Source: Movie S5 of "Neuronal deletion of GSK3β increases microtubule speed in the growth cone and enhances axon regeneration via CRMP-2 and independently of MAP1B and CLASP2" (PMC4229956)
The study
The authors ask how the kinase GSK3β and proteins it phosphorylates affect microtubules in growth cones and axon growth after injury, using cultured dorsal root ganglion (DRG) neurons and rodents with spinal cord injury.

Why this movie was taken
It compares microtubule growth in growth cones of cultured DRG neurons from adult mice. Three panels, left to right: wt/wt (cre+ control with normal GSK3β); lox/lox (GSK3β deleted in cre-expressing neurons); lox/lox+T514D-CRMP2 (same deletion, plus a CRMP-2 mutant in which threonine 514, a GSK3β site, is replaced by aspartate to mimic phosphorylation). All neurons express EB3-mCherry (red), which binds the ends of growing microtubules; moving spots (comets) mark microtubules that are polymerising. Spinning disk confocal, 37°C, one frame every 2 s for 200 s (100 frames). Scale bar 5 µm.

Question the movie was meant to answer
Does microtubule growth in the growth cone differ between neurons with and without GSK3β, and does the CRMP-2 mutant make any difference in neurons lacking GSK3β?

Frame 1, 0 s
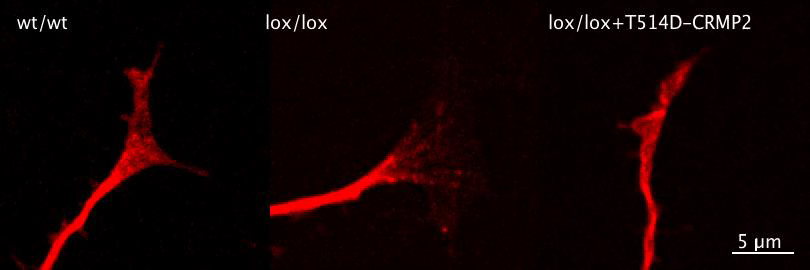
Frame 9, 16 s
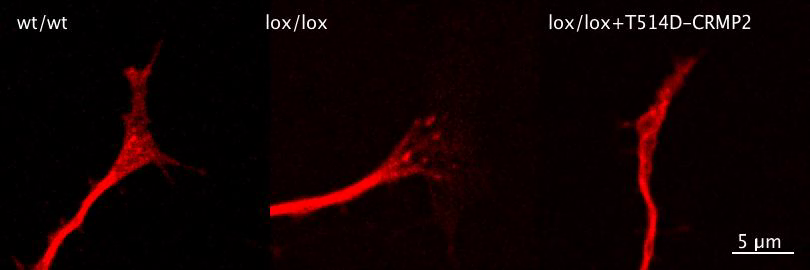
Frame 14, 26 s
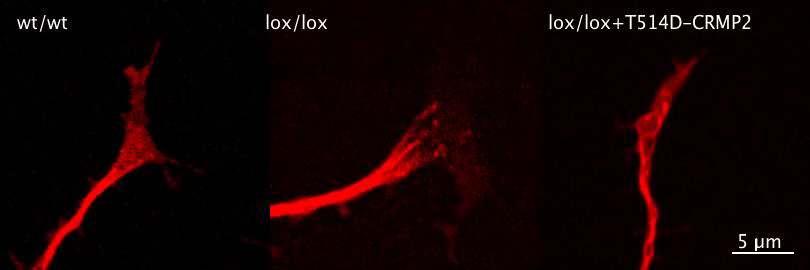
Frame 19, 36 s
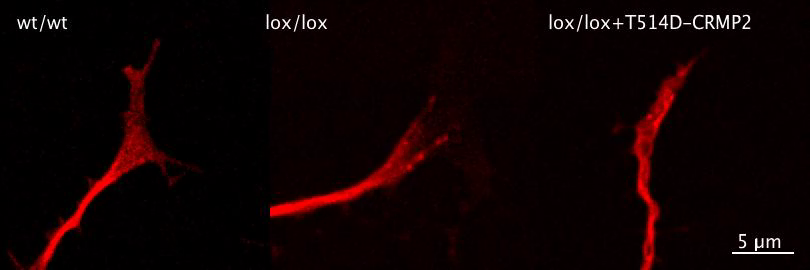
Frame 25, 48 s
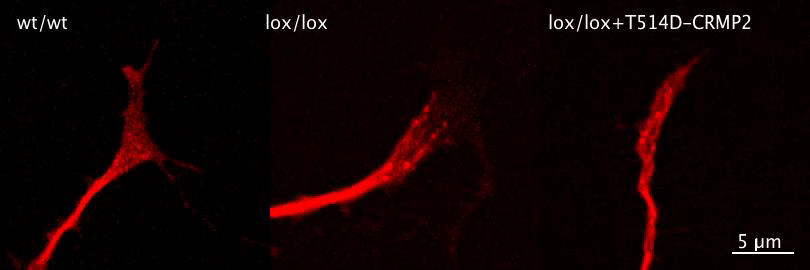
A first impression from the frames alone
A far-leading EB3 punctum and its neighbours vanish before the lamella on that side withdraws. At 0 s a bright EB3 punctum sits at the extreme corner of the fan, several µm beyond the dense microtubule zone. It is gone by 4 s, and the remaining puncta on that side are lost over the next 20 s or so. The faint lamella there pulls up into a thin remnant only from about 24-48 s, while EB3 runs persist on the other side. Seen: this order in one cone. Known: asymmetric microtubule invasion can steer growth cones. Inference: loss of pioneer microtubules may remove support from one side before actin withdraws, so the turn may be chosen by selective loss as well as by growth. Loss of EB3 is not proof that a microtubule is gone, and a focus change near 26 s is a confound.

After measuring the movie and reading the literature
Growth cone side loses spots, then withdraws
In one turning nerve growth cone, spots marking growing microtubules became scarce on one side and that edge then broke away about 10 seconds after the outermost spot had gone, but a few spots were still there during the break, so the movie cannot show that losing them caused the withdrawal.

What cannot be tested comes first: this movie has EB3 only, in one plane, and one event in one lox/lox growth cone. Whether microtubules were lost, and whether their loss caused the withdrawal, is open.

Growing microtubules sometimes run beyond the dense core of a growth cone into its thin outer sheet. The first reader proposed that such pioneers vanish from the abandoned side before the sheet withdraws.

The order is partly there, with corrected times. A spot 4.6 µm beyond the dense zone fades in place and reaches the later floor by about 8 s; two neighbours last to about 10 s. The sheet's inner margin holds to 16 s, starts to move at 18-20 s and jumps by 24 s, when the patch it covered is near background. The lag from the corner spot is 10-12 s. The tip stays anchored and the sheet thins to a strand by 48 s.

Three measurements blur the order. Lower-side spots are still detected at 20-26 s, during the break, though some sit by a compression block edge. The same sheet was already dimming between 4 and 10 s. And the distal bundle was swinging away from about the start. The frame-14 change is mainly a gain shift, but with a small sharpness dip at 26-30 s, after the main break.

Does a sheet without comets withdraw? Not necessarily: a fixed upper box had no spots in 11 of 17 sampled frames and persisted, and the Movie S6 lox/lox cone keeps a comet-poor lamella for minutes. In Movie S3 a WT lobe pulls in with EB3 at its edge. Against my reading, when retained-side spots fell, its far area also fell, from 24 to 16 µm², before partly recovering. None of 5 other movies gave a clear repeat by eye.

I infer that ordinary excursions ended while the bundle realigned and the sheet was released, about 55%; causal microtubule loss gets 20%, a shared upstream cause 20%.

The paper's passages and figures for this experiment (6F-H, 7J-L, S3) do not report it. The idea is old: pioneer orientation often predicts direction (review), and local EB1 inactivation makes growth cones turn away or retract. In DRG cones EB3 dynamics did not distinguish extension from spontaneous retraction. What remains new is one timing in one cone.

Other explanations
1) Selective loss of pioneer microtubules triggers withdrawal and helps choose the turn: 20%. For: order in 1 of 1 event; local EB1 inactivation makes growth cones turn away. Against: spots present at the break; bundle already swinging; comet-poor lamella persists elsewhere.
2) One upstream cause (local contractility or adhesion loss) moves microtubules and detaches the lamella: 20%. For: overlap of swing, spot loss and break. Against: no force or adhesion readout. Hard to separate from the main reading.
3) Axial lifting out of the confocal plane: 5%. For: single plane, faint lamella, sharpness dip at 26-30 s. Against: the dip follows the break, tip and remnant remain visible in place.
4) Compression or noise: below 1% for the whole event; can alter the frame-1 spot and dim spots near x=448.

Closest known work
Nearest opened: PMC9917429 (keyword passages). Local EB1 photoinactivation in human neurons: peripheral microtubules depolymerise, F-actin flow unchanged, 29 of 58 retract, about 38% turn away. Same: one-sided loss of microtubule growth precedes turning away. Differs: induced, causal, tubulin and actin imaged, not GSK3β.
PMC6056669 (opened, keyword passages): EB3 tracking in mouse DRG growth cones; no polymerisation parameter differed between extending and spontaneously retracting cones. Same cells and marker; whole cones, not sides.
PMC4485311 (opened, keyword passages): review; pioneer microtubule orientation often predicts outgrowth direction (Sabry 1991, Tanaka 1995); local nocodazole gives the opposite of attraction (Buck and Zheng 2002).
PMC2289145 (Sabry), PMC6758015 (Buck and Zheng), PMC6573642 (Challacombe): tried, not in the open collection. PMC3705140: abstract only.
Left as new: only the 10-12 s timing in one spontaneous, GSK3β-null adult DRG cone.

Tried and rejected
Focus jump at 26 s as the cause: unlikely, since the change is mostly a one-frame gain shift and follows the break, but a small sharpness dip remains. Lateral drift: rejected, anchored tip fixed. Detector blindness: limited to dim spots. Retained-side spot loss as a decisive counter-test: withdrawn, because area fell by a third too and the dense mask confounds it. Thresholded lower area for timing: dropped for margin and patch, because noise and spots enter. The background statistic in a check included bright structure and was not used. Clear repeat in five other movies: not found by eye. Genotype link: not testable, one cone per genotype here.

